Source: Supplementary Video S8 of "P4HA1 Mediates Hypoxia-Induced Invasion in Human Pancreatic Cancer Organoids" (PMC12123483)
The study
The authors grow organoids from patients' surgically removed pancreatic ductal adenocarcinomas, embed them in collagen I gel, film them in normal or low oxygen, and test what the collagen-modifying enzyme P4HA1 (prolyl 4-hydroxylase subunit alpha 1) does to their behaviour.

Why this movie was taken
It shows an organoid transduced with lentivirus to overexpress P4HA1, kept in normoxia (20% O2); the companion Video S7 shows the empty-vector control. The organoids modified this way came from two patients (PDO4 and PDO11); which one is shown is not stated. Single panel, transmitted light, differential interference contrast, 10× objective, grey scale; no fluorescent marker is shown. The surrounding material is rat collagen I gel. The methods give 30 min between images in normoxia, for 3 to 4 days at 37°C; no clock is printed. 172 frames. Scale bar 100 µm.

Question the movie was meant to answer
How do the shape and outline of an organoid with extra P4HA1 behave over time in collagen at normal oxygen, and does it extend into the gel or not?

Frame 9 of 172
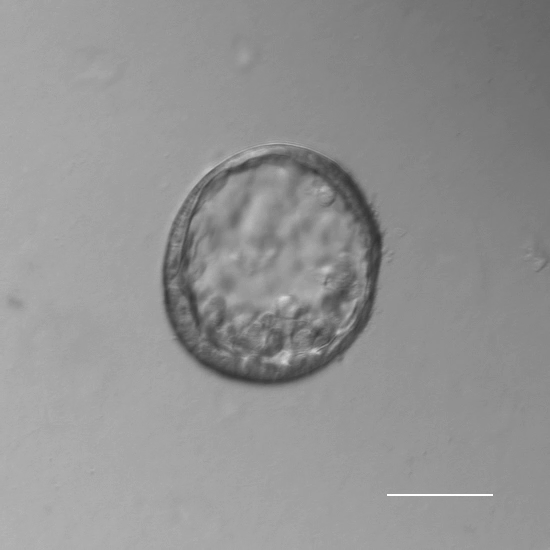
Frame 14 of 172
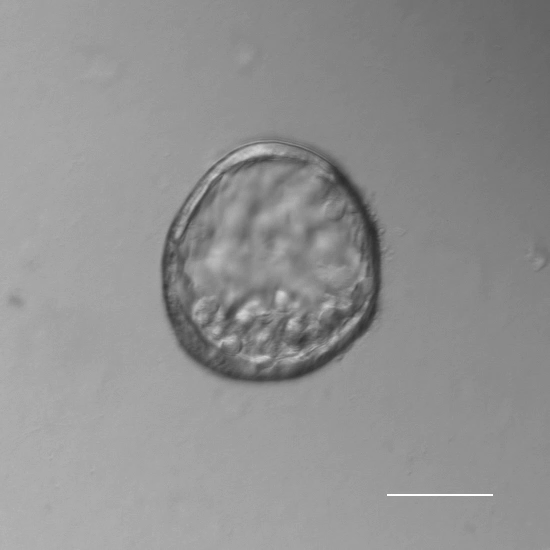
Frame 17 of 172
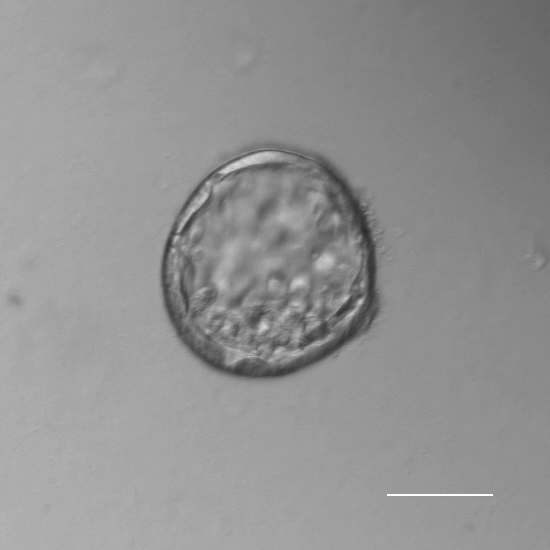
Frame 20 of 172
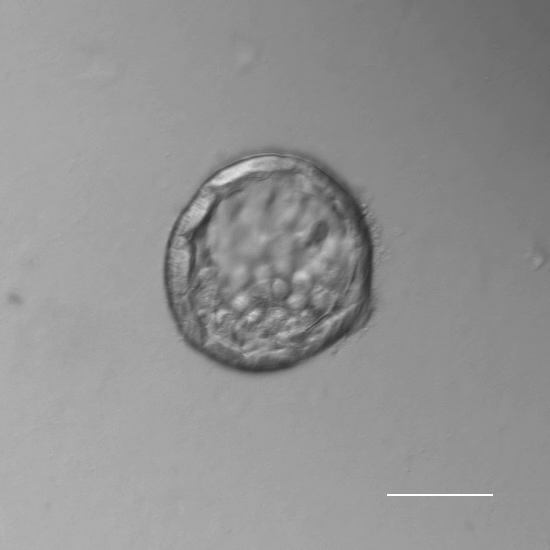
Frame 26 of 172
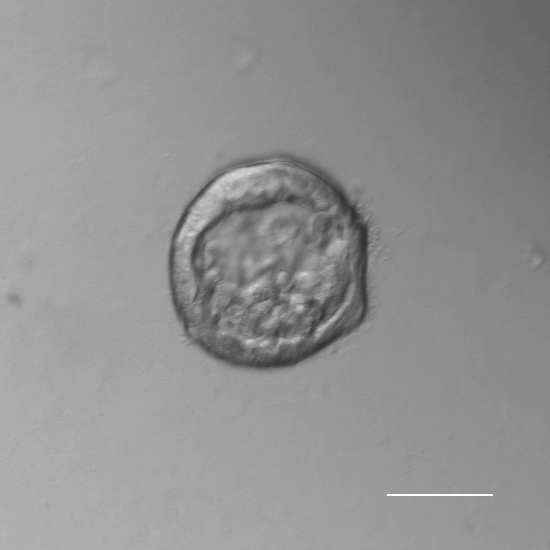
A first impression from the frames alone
The wall may pile up where turning stalls: local flow continues in the old sense and thickens the epithelium ahead of it. Seen: wall and contents turn together early, then almost stop by about frame 12-14. In frames 17-20 a dark dome in the lower wall still slides 25-30 µm toward the flank opposite the fringe, in the same sense as the earlier turning, while clefts on that flank move much less. The flank then deepens, and by frames 25-26 the thick layer continues in the same sense across the top. Shrinkage alone is too small to double the depth. Inference: turning may not stop everywhere at once. One sector may grip the collagen first, so cells still crawling behind it crowd into a thick cap. A rotating cyst would then acquire a thick side and a thin side, and the first extensions form outside the cap. Tilt of the cyst could imitate part of this.

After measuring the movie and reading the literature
Turning cyst wall crowds, thickens, then reverses
In one pancreatic cancer organoid, the lower part of the turning wall kept sliding toward a part that had nearly stopped, the wall between them thickened while the cyst shrank, and the sliding wall then reversed; whether crowding caused the thickening is untested.

What cannot be tested here comes first. There are no labelled nuclei, no z-stack and no collagen signal, so crowding cannot be told for certain from a changed section, and the reason a sector stops is unknown. Everything below is one bout in one organoid.

The organoid is a fluid-filled cyst whose wall crawls around inside collagen before it puts out extensions. The first reader proposed that wall still moving piles up against wall that has stopped. I unrolled the rim and tracked wall texture by angle.

Turning is real: the lower wall moves clockwise at about 6-12 degrees per frame in frames 1-7. It stops unevenly. By frames 10-13 the lower wall is almost still while the left continues at 5-6 degrees per frame. The upper-left then slows, and the lower wall starts again at 3.5-5 degrees per frame until about frame 20. The later slide is a second bout.

During it flow converges. The lower wall advances, the upper-left is nearly still and the top drifts back. Wall spanning about 132 degrees is squeezed to about 102 (hand-read). With cyst shrinkage this predicts thickening of about 1.45 on average. Near the left pole prediction and measurement agree (1.34 and 1.32). Farther up, where the wall thickened most (1.47), local landmarks predict only 1.17. An earlier convergence in frames 13-16 gave no thickening. So crowding is a plausible contributor, not a sufficient cause. Gel debris and focus were steady.

The second half of the idea is not supported. As the top thickens from frame 22, the lower and left wall reverses, and the top cannot be tracked in frames 25-31. A similar thick layer was in the same place in frame 1, when the cyst was about equally small, and thinned on inflation. Deflation plus tissue entering the plane better explains the cap.

None of the five other movies opened showed a repeat, although only two were tracked, one poorly. S1 barely turns and still has local bulges. Nothing here can be attributed to P4HA1.

The source passages, Fig. 5 and Supplementary Fig. S1 do not discuss rotation or wall flow; other figures were not opened. Rotation before invasion is known in cysts, as are rotation and size oscillation in pancreas organoids. The nearest paper shows cells in mammary organoid branches jamming behind slow tips, the tip thickening and the flow reversing. What remains is one possible case of that in the closed wall of a rotating tumour cyst.

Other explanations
1. Deflation alone, with the wall returning to an initial uneven thickness: about 30% for the flank. For: area falls about 19% from frame 12 to 31; shrinkage starts near frames 13-15, when the lower flow restarts; a similar upper-left thick layer existed in frame 1 at similar radius. Against: uniform deflation over frames 16-22 gives x1.13 only and no 30° loss between landmarks.

2. Tilt or thicker tissue entering the plane: about 20% for the flank, the leading account (with 1) for the top cap. For: texture lost at the top in frames 25-31; the thick place is fixed in the laboratory frame although the wall turned past it; the 195-230° excess thickening beyond local compression. Against, for the flank: coherent in-plane converging tracks.

3. DIC shading: biases left-right comparison, because the inner edge at the right is hidden, but not change with time at one angle. The inner edge could be traced only at 160-285°, so a matching thin side was not measured.

4. Stage or focus drift: unlikely for frames 9-32. Focus visibly varied in frames 2-4.

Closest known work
Nearest: PMC10903482 (opened at passages), human mammary organoids in collagen. Cells jam behind slower tip cells, the tip thickens relative to the branch at reversal (10 events, 5 branches, 4 organoids, p = 0.00691) and flow reverses; alveoli rotate persistently. Same: convergence on slower cells, thickening, reversal. Different: elongated branches. Left as new: the same order of events in the closed wall of a rotating pancreatic cancer cyst, one event.

PMC12714399 (opened): epithelial cysts go from rotational to invasive migration after HGF. No sector-by-sector stopping in the passages read.

PMC7903752 (opened): pancreas and cholangiocarcinoma organoids with size oscillation and uniform monolayer rotation, not tied to uneven thickening. Its oscillations last 30 min to 2 h, faster than the deflation here.

PMC9445099 (opened): branched murine PDAC organoids with back-and-forth motion and a branch-widening phase over days.

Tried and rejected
The low-threshold mask included a halo, so a robust Fourier rim fit replaced it for polar work. The inner-boundary trace failed at the top in frame 26, after about frame 30, and at 180-195° in frame 16; those values were not used. Lagrangian strain from 20° bins was implausible at 160-200° (x2-3.5), so landmarks are preferred. Shifts in frames 13-22 from a featureless background patch were poor registration; gel debris did not move. A check returned nothing and was redone. The earlier claim that the x1.45 sector average 'matches' x1.55 at 195-230° is withdrawn as a local test, because the middle cleft shows little local compression there.

